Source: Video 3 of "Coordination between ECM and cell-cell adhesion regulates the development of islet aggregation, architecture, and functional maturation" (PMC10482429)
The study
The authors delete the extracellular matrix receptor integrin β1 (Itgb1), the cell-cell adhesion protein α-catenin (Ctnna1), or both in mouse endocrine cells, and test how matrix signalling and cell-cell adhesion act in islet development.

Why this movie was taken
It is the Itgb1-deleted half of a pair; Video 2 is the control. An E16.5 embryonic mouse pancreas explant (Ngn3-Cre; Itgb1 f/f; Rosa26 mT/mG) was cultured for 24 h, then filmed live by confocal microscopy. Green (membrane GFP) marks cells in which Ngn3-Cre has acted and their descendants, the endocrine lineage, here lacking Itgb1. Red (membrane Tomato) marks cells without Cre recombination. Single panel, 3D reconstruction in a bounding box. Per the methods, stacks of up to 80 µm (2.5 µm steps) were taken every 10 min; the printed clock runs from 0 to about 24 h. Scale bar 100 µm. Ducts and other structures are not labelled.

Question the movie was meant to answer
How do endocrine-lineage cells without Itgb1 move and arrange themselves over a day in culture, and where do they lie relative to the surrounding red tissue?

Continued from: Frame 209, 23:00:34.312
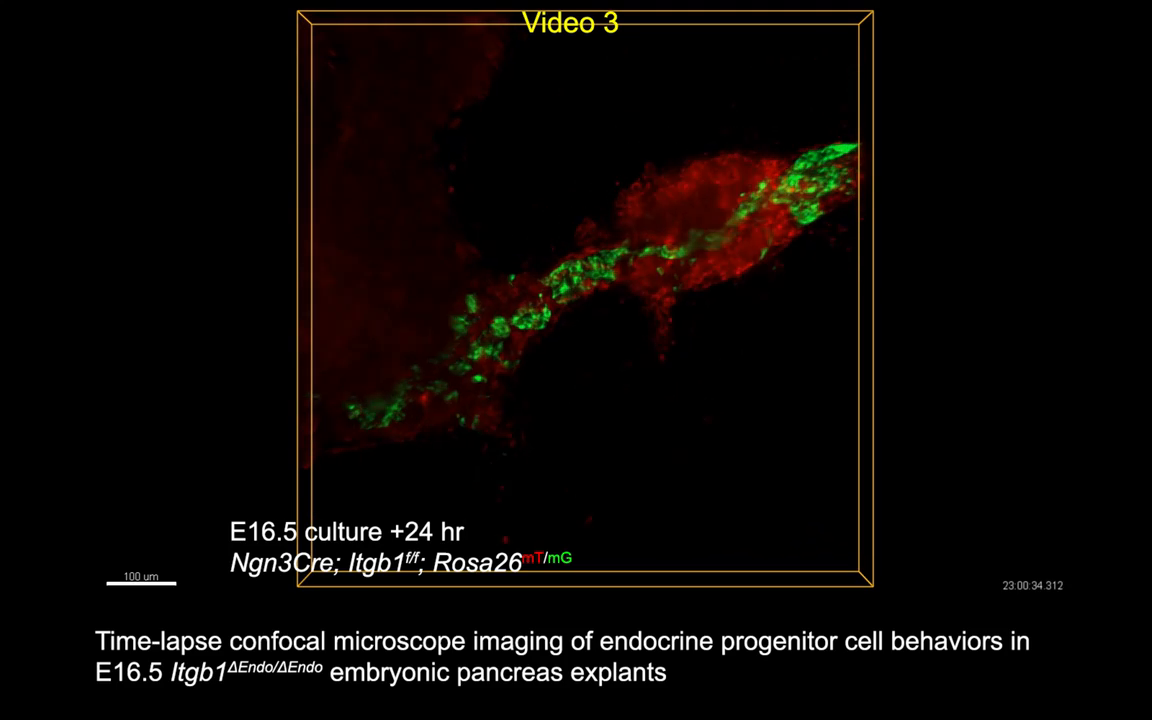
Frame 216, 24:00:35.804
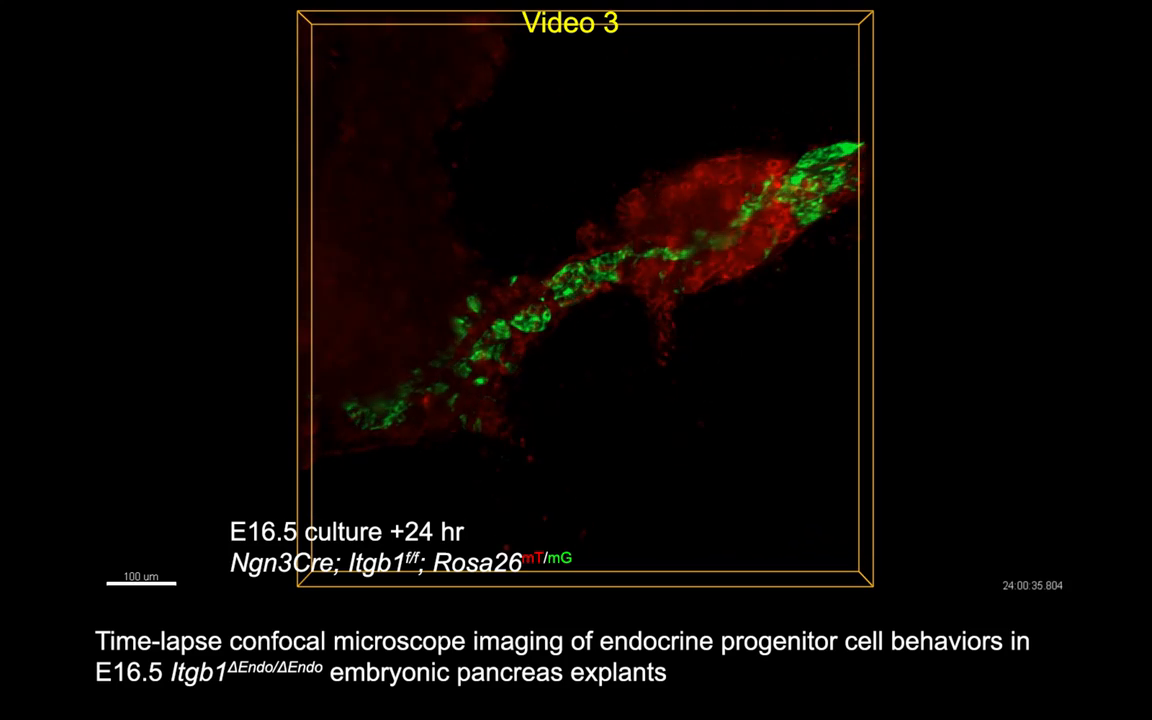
The Itgb1-deleted cells largely hold their arrangement in this last hour, so regrouping is now slow. The upper cord segment and the oval stay separate along the bridge. Within the cord segment, GFP-positive membranes outline a honeycomb of closely apposed cells, consistent with maintained cell–cell adhesion. Tomato-positive outlines sharpen slightly too, so better focus, rather than tighter packing, probably explains the added clarity.

At the bridge's base, the small rounded group stays distinct from the patchier group below it, with thin GFP-positive links still crossing between them. The split is therefore holding but is not complete. The small GFP-positive profiles farther below also stay apart, neither joining the clusters nor gathering into a new one.

At the lobe tip, a narrow cleft marks off the upper projection from the rest of the mass, which remains joined near the lobe.

The lineage ends mainly as cohesive clusters, both between Tomato-positive cells and at the tissue edge, with a few separate cells near the base. Cell–cell adhesion without integrin β1 plausibly supports the clusters, but this movie alone cannot show what integrin loss changed.

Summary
In the embryonic pancreas, Ngn3-expressing progenitors leave the ductal epithelium and gather into islets, using integrin β1 to engage matrix and cadherin–catenin junctions to hold one another (known from other work). Here Itgb1 is deleted in the endocrine lineage but α-catenin is left intact. At 0 h its cells form a nearly continuous cord along the tissue bridge, looser groups at the bridge's base, a strand at the main tissue's margin and a cluster at the lobe tip. By about 6 h the base groups tighten and the cord develops a waist. The waist thins to a thread by 14 h and parts by 17 h, and by about 18 h the shorter piece has rounded into an oval that persists to 24 h. Meanwhile the tip cluster extends outward, reaching the edge of the imaged volume by about 13 h, then fills in. Most cells stay in cohesive groups, probably through catenin-based junctions, which are not labelled, but a few lie singly near the base. Tomato-positive tissue also reshapes, so some displacement is passive.

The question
The movie answers this partly. It shows clearly that most Itgb1-deleted cells remain grouped and rearrange locally: one cord at 0 h becomes a chain of compact clusters by 17 h. Bridge clusters lie between Tomato-positive cells, the tip cluster lies at the tissue edge and projects outward, and the margin strand becomes a rounder clump under a thickening Tomato-positive layer. About five small GFP-positive profiles lie apart near the base by 23 h, so separation of some cells is not excluded. In the control (Video 2), loose groups at the bridge's base also compact into rounded clusters, some cells also lie apart, and the bridge lineage stays a thin, uneven string. Clustering is therefore not special to the mutant, and one explant each, with different starting shapes, cannot show what integrin loss changed. Individual paths and position relative to ducts or basement membrane remain unresolved. Tomato in the main tissue fades far more than in the lobe, so depth or tissue health may change there. Integrin loss itself is not shown.

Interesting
1. The bridge cord divides into compact beads (waist by about 6 h, thread at 14 h, gap by 17 h). Tension within a cohesive but weakly anchored cord could do this; so could the cord fission proposed for normal islet formation (PMC2770846). The bridge does not lengthen before the cord parts, which argues against stretch. I am confident of the gap and moderately confident that cells separated. Testing: cell tracking, laser cuts, myosin inhibition, and comparison with several controls and Itgb1/Ctnna1 double mutants.

2. The tip cluster advances as a mass beyond the lobe, by about 60 µm, mainly between 3 and 13 h. Cells could be sorting to the surface, migrating collectively or being squeezed out. The advance is clear, although the volume's edge hides its end; the cause is uncertain. Testing: a larger volume, tracking relative to Tomato-positive neighbours, and laminin staining.

3. The lobe narrows across the GFP-positive tract (about 225 to 190 µm) while a Tomato-positive strand grows beneath it, from roughly 20 µm at 9 h to 45 µm at 14 h and about 110 µm at 24 h. Mesenchyme or nerve-associated cells may be pulling on the tissue or spreading onto the substrate. The shape change is clear; the cell identity is a guess. Testing: PDGFRα, endothelial and neural markers, and cutting the strand.

